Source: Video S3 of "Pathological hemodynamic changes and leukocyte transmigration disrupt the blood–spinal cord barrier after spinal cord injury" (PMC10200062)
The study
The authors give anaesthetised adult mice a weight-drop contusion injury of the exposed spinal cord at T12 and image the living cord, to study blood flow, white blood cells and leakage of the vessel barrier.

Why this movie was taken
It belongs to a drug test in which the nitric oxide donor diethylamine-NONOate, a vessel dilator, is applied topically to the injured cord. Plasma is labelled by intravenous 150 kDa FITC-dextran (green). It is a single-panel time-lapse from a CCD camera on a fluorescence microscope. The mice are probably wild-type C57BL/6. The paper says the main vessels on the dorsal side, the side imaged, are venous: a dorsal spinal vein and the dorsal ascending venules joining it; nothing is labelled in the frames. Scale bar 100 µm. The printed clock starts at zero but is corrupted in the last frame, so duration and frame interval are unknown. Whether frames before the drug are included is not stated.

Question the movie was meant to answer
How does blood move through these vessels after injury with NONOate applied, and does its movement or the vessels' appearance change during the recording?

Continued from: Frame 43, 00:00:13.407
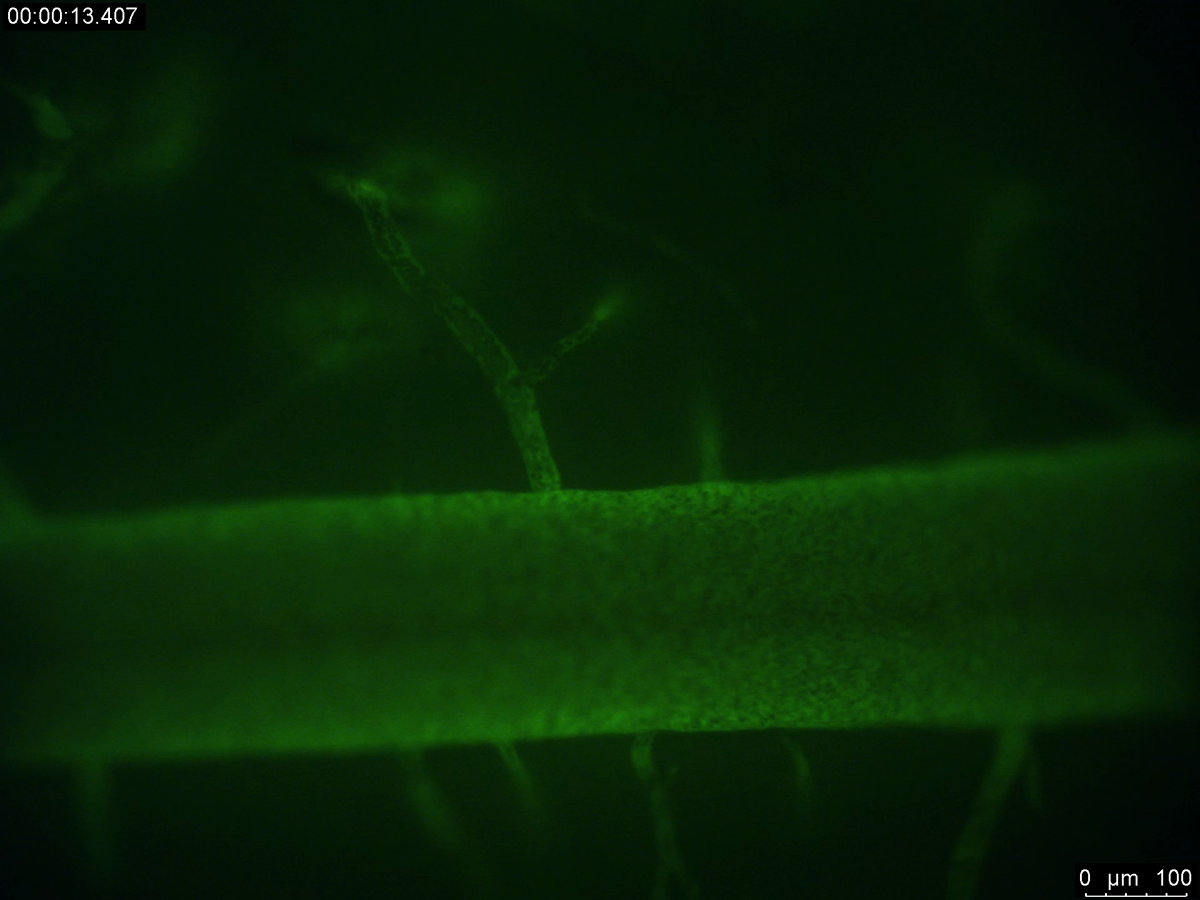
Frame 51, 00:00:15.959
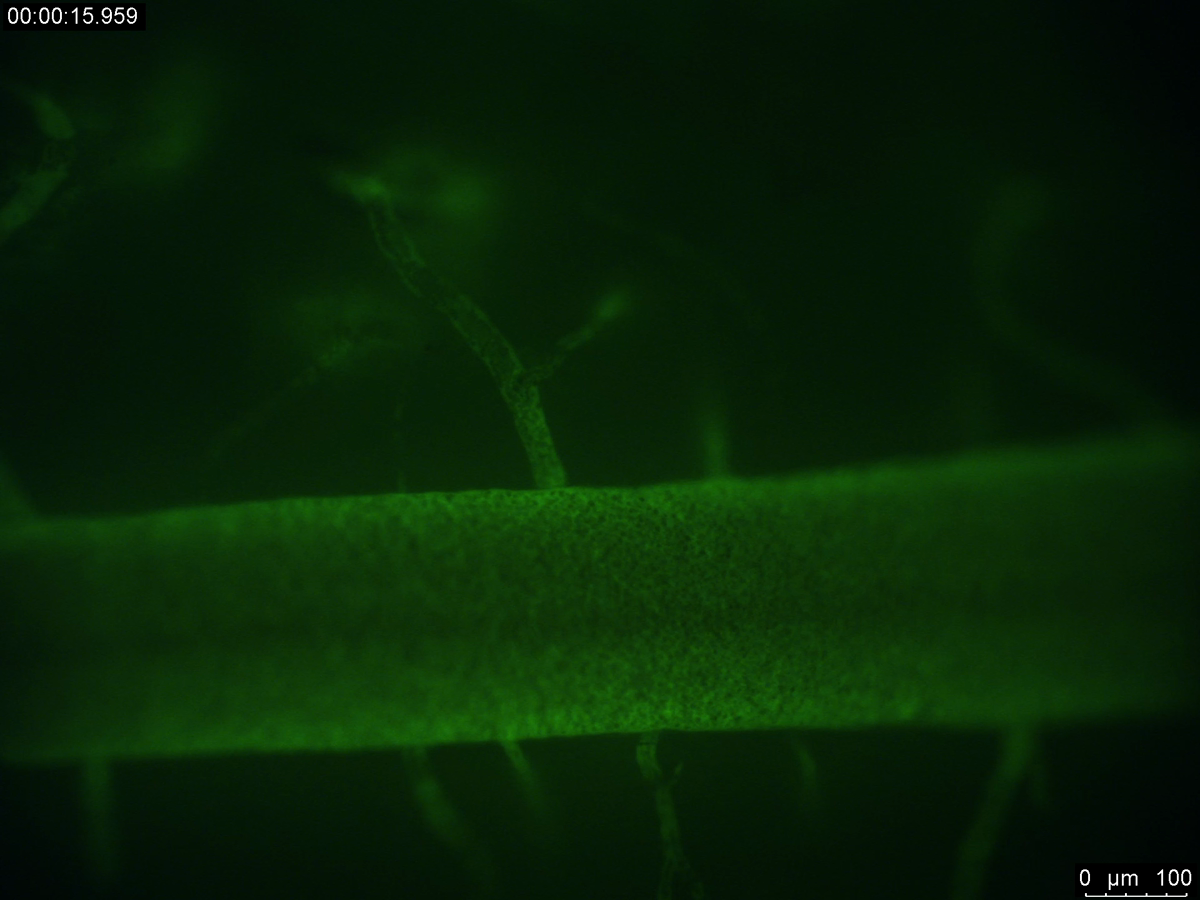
Blood keeps creeping toward the vein through the injured cord's largest venule, about 9 µm in 2.6 seconds, while the vein's blood keeps moving in starts. Red cells in the vein are round in most views, when they shift 2–14 µm per view, mainly toward the largest venule's junction. Near 15.3 s they are again slightly drawn out along the vein, with a weaker hint about 0.96 s earlier. Both come as the sharp zone jumps along the trunk and without a return from a large sway, so brief faster flow, or focus on faster cells, can also occur between sways. None of it is sustained, so it gives no sign of a lasting rise with NONOate.

Just before the end, as the cord begins another sway, the vein's cells go about 13 µm the other way, again a reversal larger than the cord's own shift.

The faint vessel beyond the small tributary fades again, while another thin branch on the other side of the largest venule sharpens as the cord shifts slightly, so such vessels come in and out of focus rather than open or close. The vein and venules keep their calibre, and no dextran haze grows beside them, so by 16 seconds there is still no visible venous dilation or gross leak.

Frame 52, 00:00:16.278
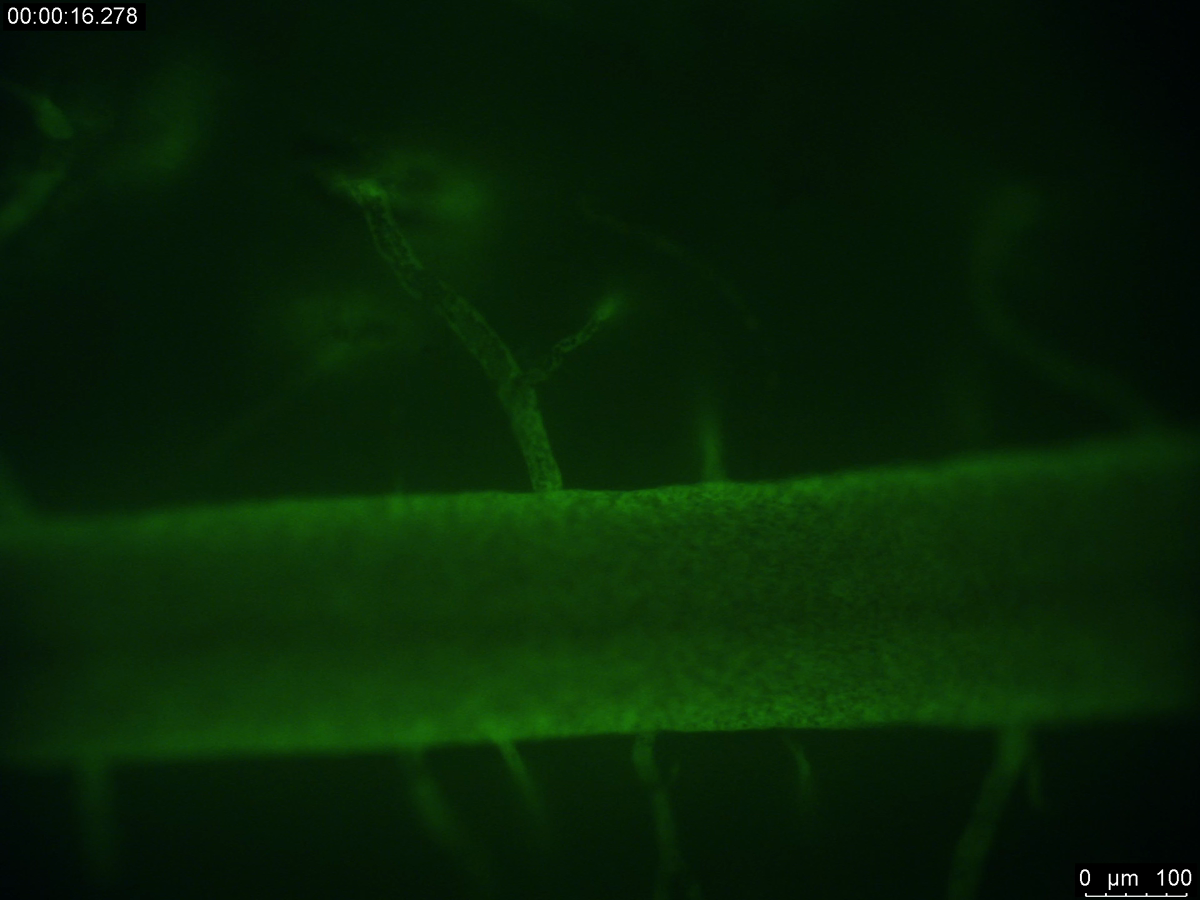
Red cells in the main vein are probably travelling along it fast enough to smear during the exposure. Within this 0.32 s, the round grains of the previous view become short dashes roughly parallel to the vein, as clear as those near 9.6 s. As at 9.6 and 13.4 s, they come while the whole cord swings back along the trunk, here by about 3 µm from the sway at 16.0 s. The recurrence is therefore tied to the sway, which returns about every 3.2 s, although views 0.32 s apart could be sampling a faster true rhythm.

That movement could stretch the grains, but the largest venule, which crosses its direction, keeps distinct walls and grainy cells that have advanced only 1–2 µm, so a surge of the vein's own blood still fits better. Breathing might both move the cord and modulate venous outflow, but this is a guess. The dashes alone do not show which way the cells run.

Vein and venules hold their calibre and no dextran haze appears beside them. The brief streaks therefore cannot be credited to NONOate.

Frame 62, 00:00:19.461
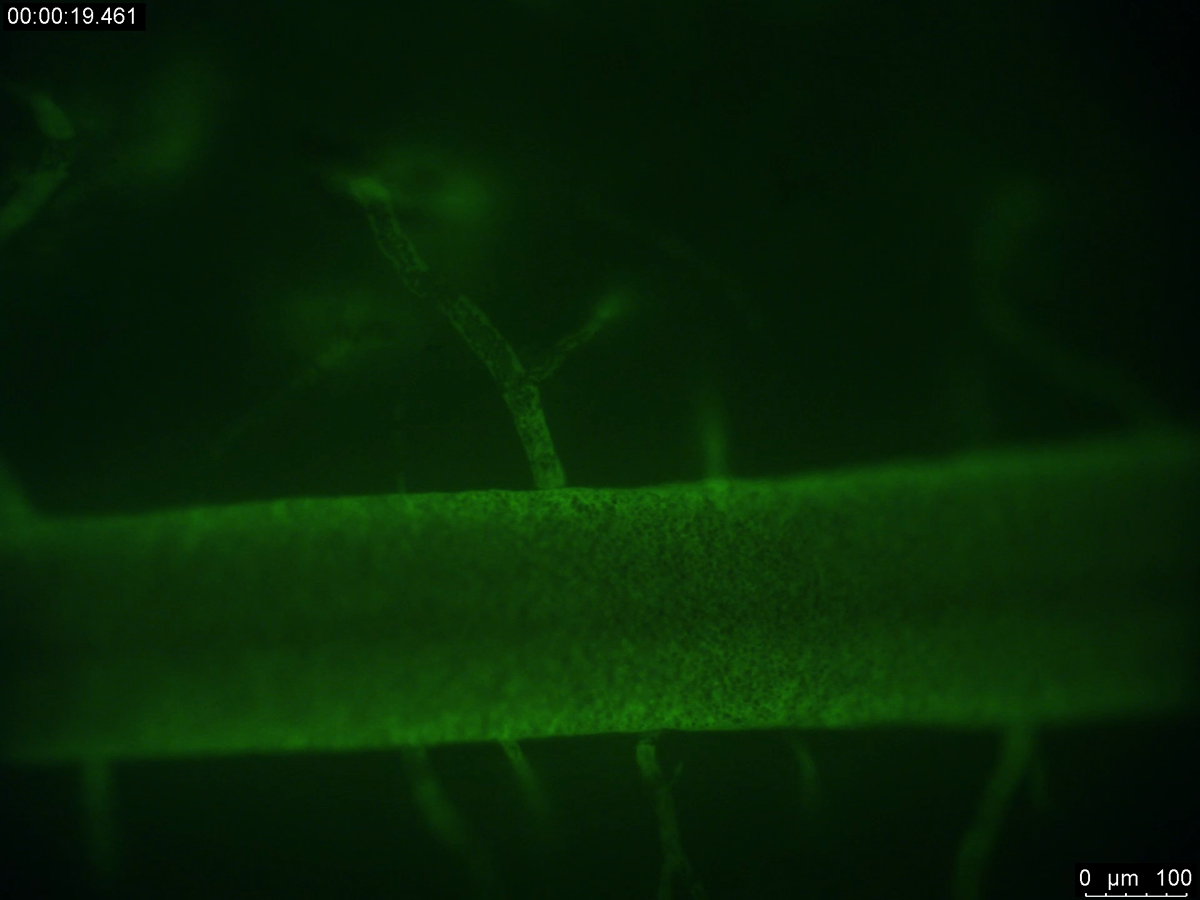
Blood continues to creep through the injured cord's largest venule, about 11 µm toward the vein in these 3.2 seconds, with no lasting change. The vein's red cells return from short dashes to round grains by the next view, but are slightly drawn out again near 17.2 s, when the sharp zone jumps along the trunk. Between such jumps they step 4–13 µm per view, mainly toward the largest venule's junction; as the cord sways again near 19.3 s they go about 15 µm the other way. The vein's blood thus advances unevenly with brief reversals, without a sustained rise in speed.

The small tributary drains too: its cells move about 3–4 µm per view toward the largest venule, roughly 10 µm/s. A venule joining the vein from the opposite flank carries cells toward the vein at about 20 µm/s.

The dim break midway along the largest venule reappears, while bright plasma lines both walls of the stretch above it around a darker, cell-rich core. Cells continue to creep through the break, so it is not blocked. The vein and venules keep their calibre and no dextran haze spreads beside them, so there is still no visible NONOate response.

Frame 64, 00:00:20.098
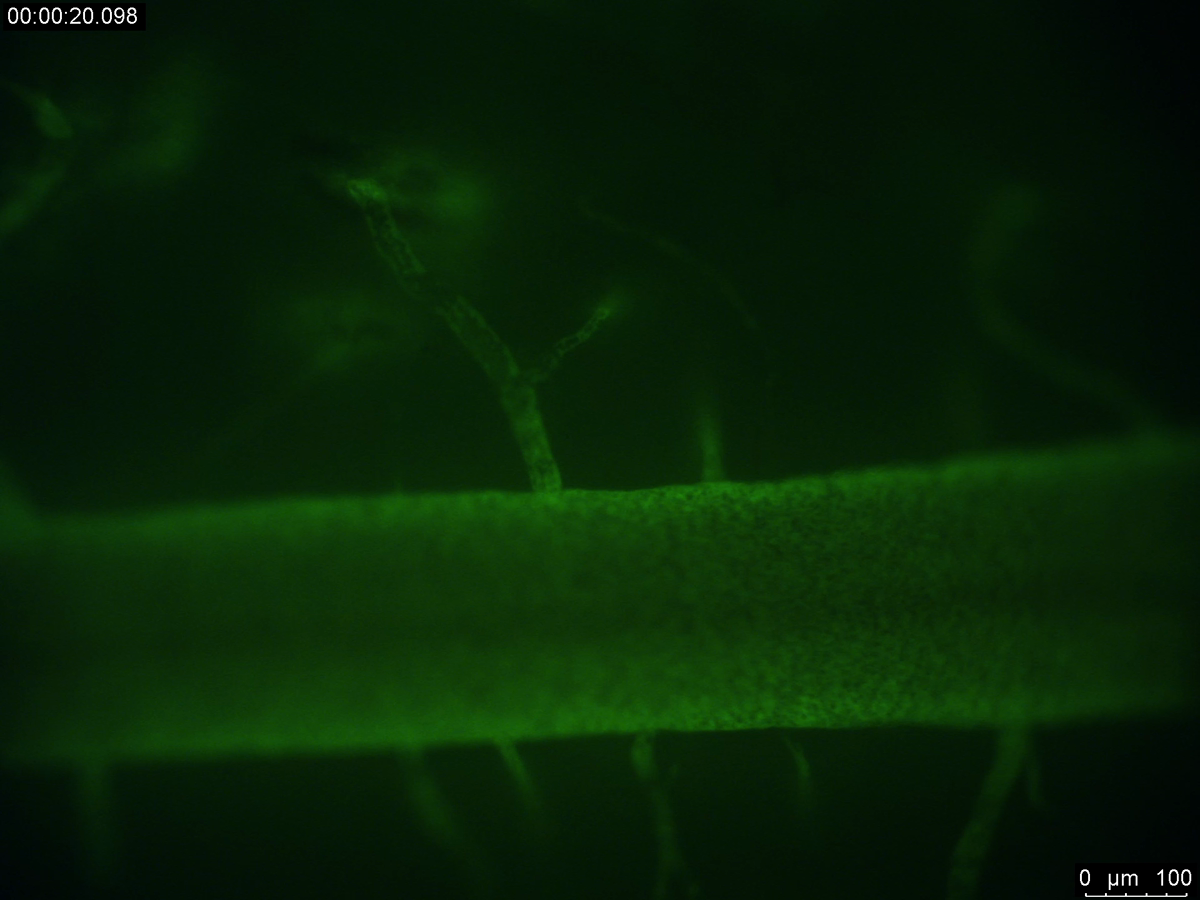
Blood still creeps through the injured cord's venules, while the vein's blood probably surges again with the cord's movement. Red cells in the main vein stay round in the next view and hardly move, then look drawn out along the vein, most clearly near one wall. The dashes again come as the whole cord swings back about 2 µm from its sway, the sharp zone slides along the trunk and the faint vessel beyond the small tributary reappears, as near 13.4 s.

The repeated pairing suggests a common cause. Movement smear, or focus reaching faster cells at another depth, could contribute, but the largest venule's cells are not drawn out along the trunk and shift only 1–2 µm per view. Breathing could both move the cord and push the vein's blood, though views 0.32 s apart cannot establish its true rhythm.

The vein and venules keep their calibre and no dextran haze spreads beside them, so there is still no visible NONOate effect.

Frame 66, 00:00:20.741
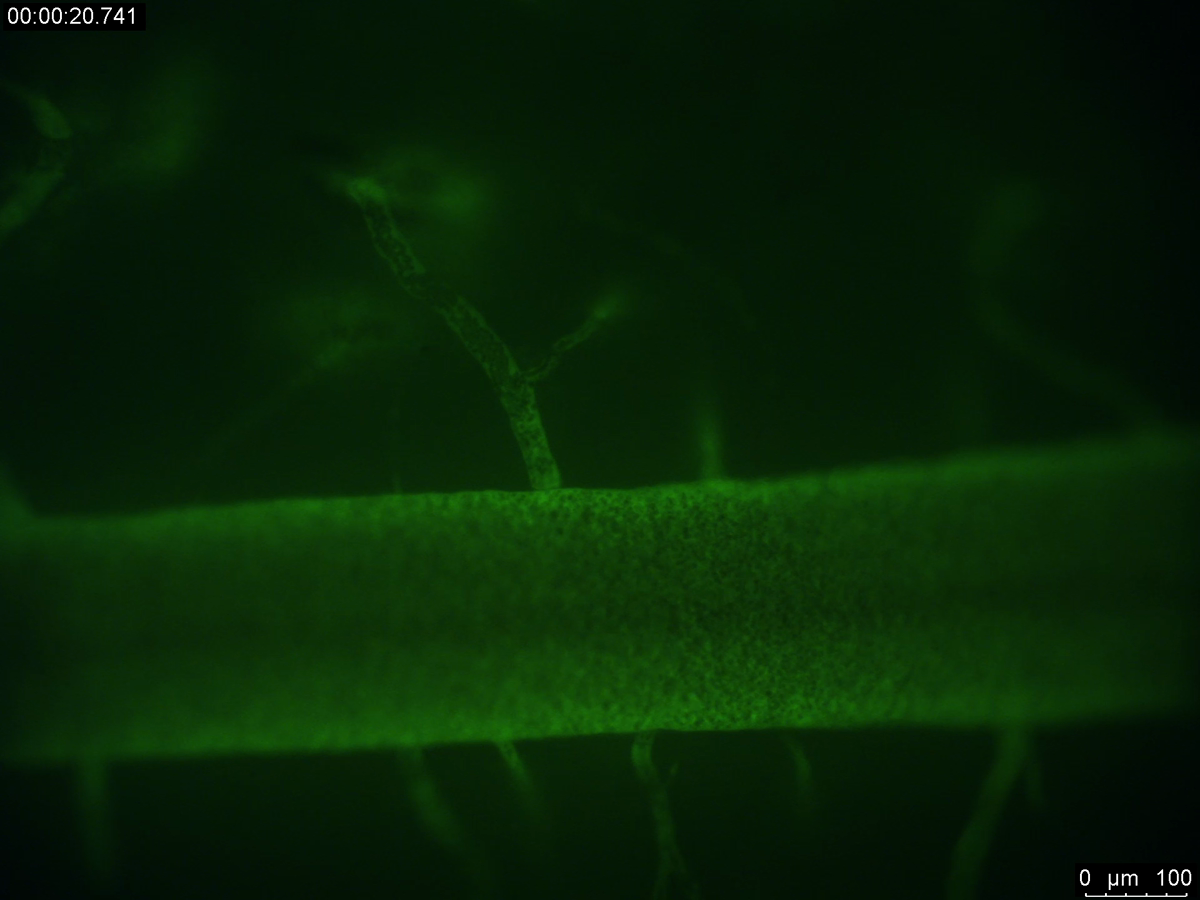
The injured cord settles back after its brief movement, and the vein's blood slows with it. Red cells in the main vein, drawn out at the start, are round grains again within 0.32 s after an advance of about 10 µm toward the largest venule's junction, about 30 µm/s. They then scarcely move by the next view, just as the sharp zone slides back toward that junction and the faint vessel beyond the small tributary fades. The dashes thus give way to nearly still blood within about 0.6 s, as a short surge would, although the focus shifts at the same time. Breathing remains a plausible common cause, acting through cord movement, venous outflow or both.

Where the largest venule meets the vein, its red cells stand out individually, and the same cells can be recognised in the last two views, moved only 1–2 µm toward the vein. This venule therefore drains only slowly. The vein and venules keep their calibre and no dextran haze spreads beside them, so no NONOate response is visible.

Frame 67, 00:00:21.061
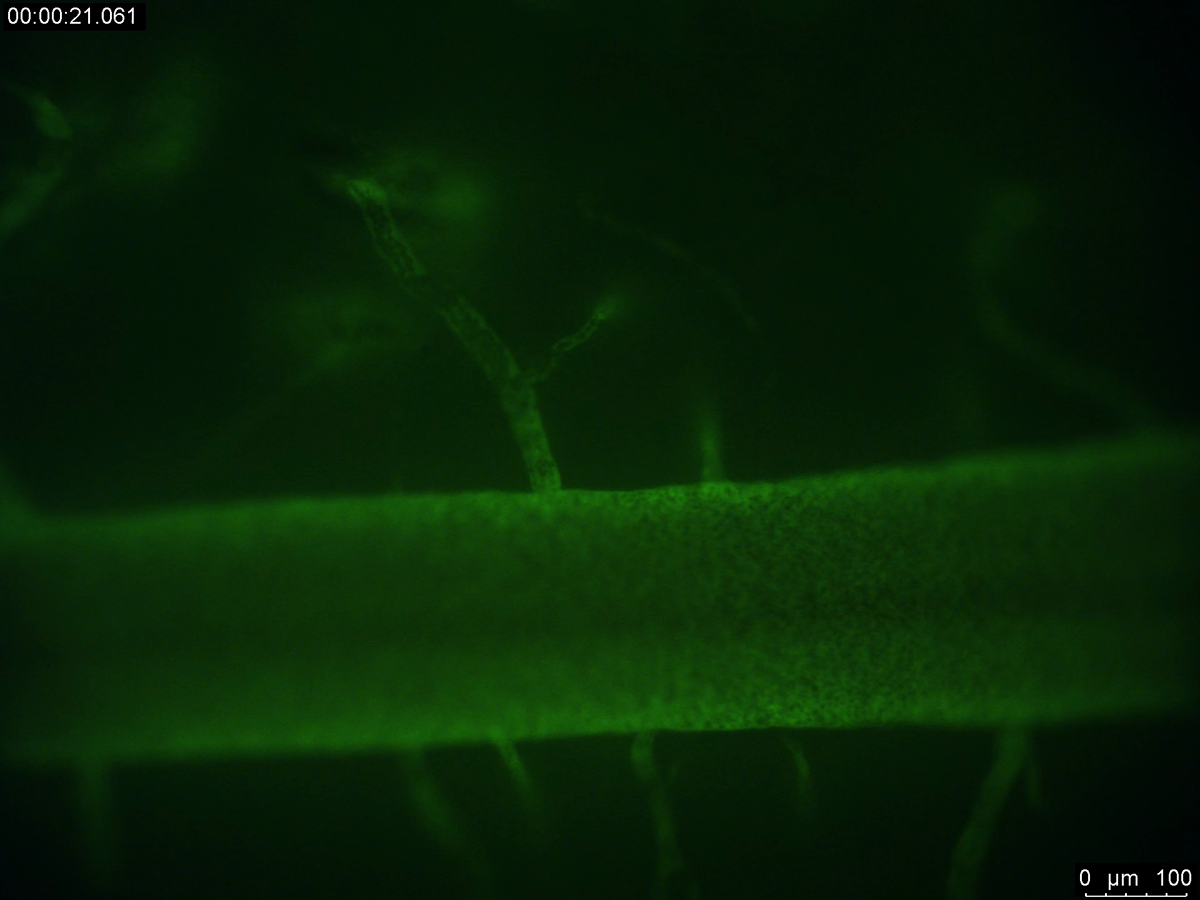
The injured cord moves again within 0.32 s, while its venules keep draining at the same creep. The sharp zone slides along the trunk away from the largest venule's junction, the red cells at that junction blur, and the faint vessel beyond the small tributary returns. Anaesthetised mice often breathe about once or twice a second, so breathing could do this, but the sampling is too coarse to confirm it.

The vein's cell pattern, nearly still a moment ago, can no longer be matched after this jump. Blurring by itself should leave the pattern recognisable, so cells have probably moved on or a different layer has come into view. In the newly focused stretch they stay mostly grainy, at most slightly drawn out, so a displaced focus alone does not seem enough to produce clear dashes; faster flow or cord motion during the exposure may be needed.

The dim break in the largest venule stays in place, with slowly creeping cells on both sides, fitting a dip better than a clot. Vessel calibre holds and no dextran haze spreads, so no NONOate response is visible.

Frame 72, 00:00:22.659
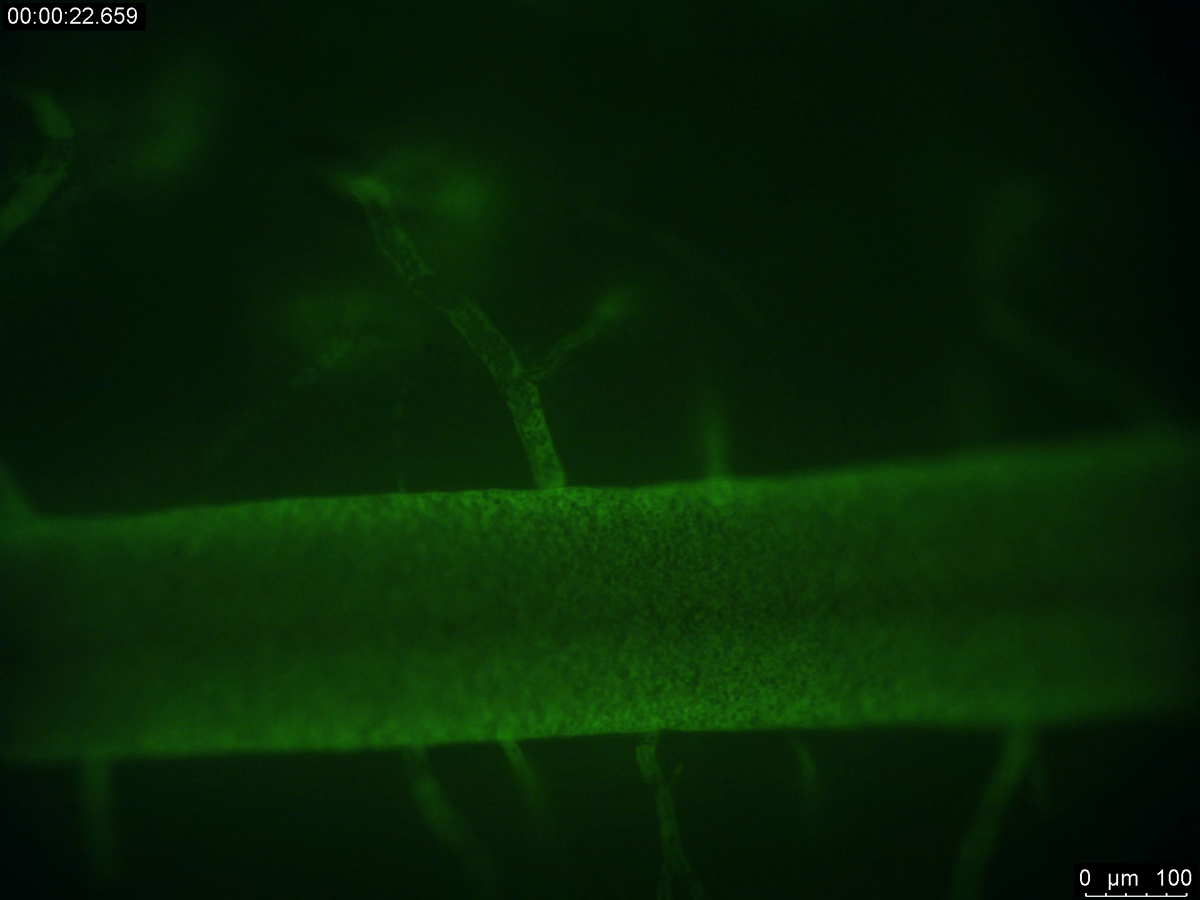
The injured cord is probably moving with each breath, while blood creeps through its venules. The sharp zone slides along the trunk toward the largest venule's junction, jumps back within 0.32 s, then returns toward the junction. With the preceding swings, this repeats about every three views, or 0.96 s. That rhythm, about 60 per minute, is plausible for breathing under deep anaesthesia, but a faster movement sampled this coarsely, including heartbeat, could look the same. A second, slower rhythm is present too: at the end all vessels sway about 4 µm along the trunk, some 3.2 s after the last time.

Red cells in the vein stay mostly round. They advance 4–7 µm per view toward the junction between jumps, lose their recognisable pattern at the jump, and go about 12 µm the other way as the cord sways. The largest venule's cells instead keep advancing 1–2 µm per view toward the vein, so the to-and-fro belongs mainly to the vein.

The dim break in the largest venule stays in place while cells creep through it, favouring a dip over a clot. Vessels keep their calibre and no dextran haze grows, so no NONOate response is visible.

